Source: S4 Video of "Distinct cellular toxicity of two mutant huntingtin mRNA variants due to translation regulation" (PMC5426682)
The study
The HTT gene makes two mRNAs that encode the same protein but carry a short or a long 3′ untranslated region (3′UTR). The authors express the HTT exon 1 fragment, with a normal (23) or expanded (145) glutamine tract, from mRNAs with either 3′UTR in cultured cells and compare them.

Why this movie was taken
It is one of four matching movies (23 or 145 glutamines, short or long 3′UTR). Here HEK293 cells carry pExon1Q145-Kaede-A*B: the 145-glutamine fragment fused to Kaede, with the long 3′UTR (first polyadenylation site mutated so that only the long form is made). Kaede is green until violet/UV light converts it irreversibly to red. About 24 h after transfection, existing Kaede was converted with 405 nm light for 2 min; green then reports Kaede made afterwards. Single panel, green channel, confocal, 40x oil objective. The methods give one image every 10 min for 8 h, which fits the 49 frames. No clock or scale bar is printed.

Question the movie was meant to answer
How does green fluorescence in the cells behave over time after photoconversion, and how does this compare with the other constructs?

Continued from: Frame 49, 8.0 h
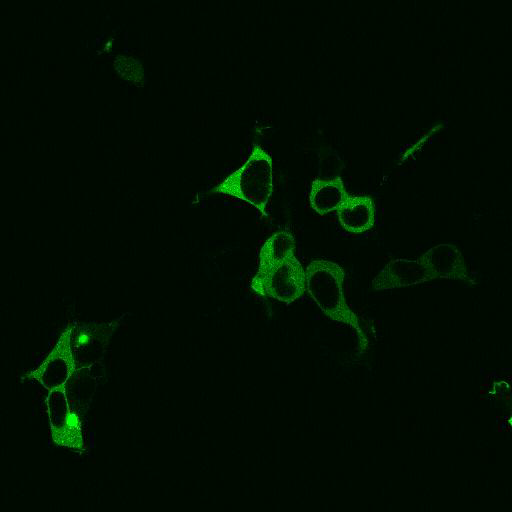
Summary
HEK293 cells translate long-3′UTR mRNA into 145-glutamine exon 1–Kaede, which stays mostly cytoplasmic and outside interphase nuclei. Conversion left little green protein at 0.0 h. Maturation of protein made before the flash probably fed the first rise, but the rise did not fade as that pool should have run down, so new translation increasingly sustained it. Green climbed in most expressing cells at different rates until about 5 h. Hourly gains then fell to roughly half or less: the central cell flattened after about 6 h, while the dim pair, spindle-shaped cell and daughters still rose. Synthesis probably moved toward balance with loss without reaching it in every cell.

The cells stayed motile, repeatedly extending and retracting processes. One weak expresser rounded up from 4.8 h, divided by 5.8 h and re-formed nuclei by 6.3 h. Late on, two of the richest cells probably nucleated inclusions. The upper right-hand cluster cell lost diffuse signal smoothly from about 6.5 h, halving roughly every 25–30 min. It showed a tiny spot at 7.0 h and a compact focus at 7.3 h, clearer from 7.7 h. The lower cluster cell began to dim by 7.8 h and showed a bright body beside its nucleus at 8.0 h as its cytoplasm lost about half its signal. Other measurable cells stayed diffuse.

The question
This movie answers the first half partly. Green fluorescence recovers strongly after conversion: 0.0 h against 3.7 h shows it in nearly every expressing cell, and the central cell is about five times brighter by 6.0 h. Between 5.7 and 8.0 h the dim pair and spindle-shaped cell gain a further 15–40%, so accumulation slowed rather than stopped. The two richest cluster cells instead lose diffuse green while gathering a focus (6.5–8.0 h). Clipping, focus, cell shape and maturation prevent a true synthesis rate.

The comparison is only qualitative, since each movie holds few cells and settings may differ. Green also recovers in the three matching movies. The short-3′UTR, 145-glutamine movie already holds compact bright bodies at 0 h and gains more; one of its cells forms a juxtanuclear focus at about 2 h and loses nearly all diffuse green within the next hour. Neither 23-glutamine movie shows a cell draining this way. This supports an inclusion reading that depends on the expanded tract, but does not rank the two 3′UTRs.

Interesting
First, the upper right-hand cluster cell had lost about three-quarters of its diffuse signal before a clear focus appeared. Soluble protein may have entered small or out-of-section aggregates first, but leakage or thinning could also contribute; in the short-3′UTR cell the focus was visible before most of the loss. Confidence in the inclusion is fairly high, in this sequence moderate to low. Fast z-stacks with a volume marker, plus FRAP of the focus, would test it.

Second, the dividing cell shared its diffuse protein about equally, and both daughters re-spread and then brightened. Division splits volume as well as protein, so it need not lower concentration; by halving the amount per cell it could still change the chance of nucleation. The division is certain, any protective effect speculative. Tracking lineages, with division blocked in some cells, would compare inclusion onset at matched starting levels.

Third, the right-hand cell of the dim pair left a strand of cytoplasm that still held fusion protein at 8.0 h, more than two hours after its shaft disappeared from the section. It may be a tethered retraction fibre or a severed fragment that sheds protein. Confidence is low. A membrane dye with z-stacks, and bleaching the cell body, would show whether they remain connected.

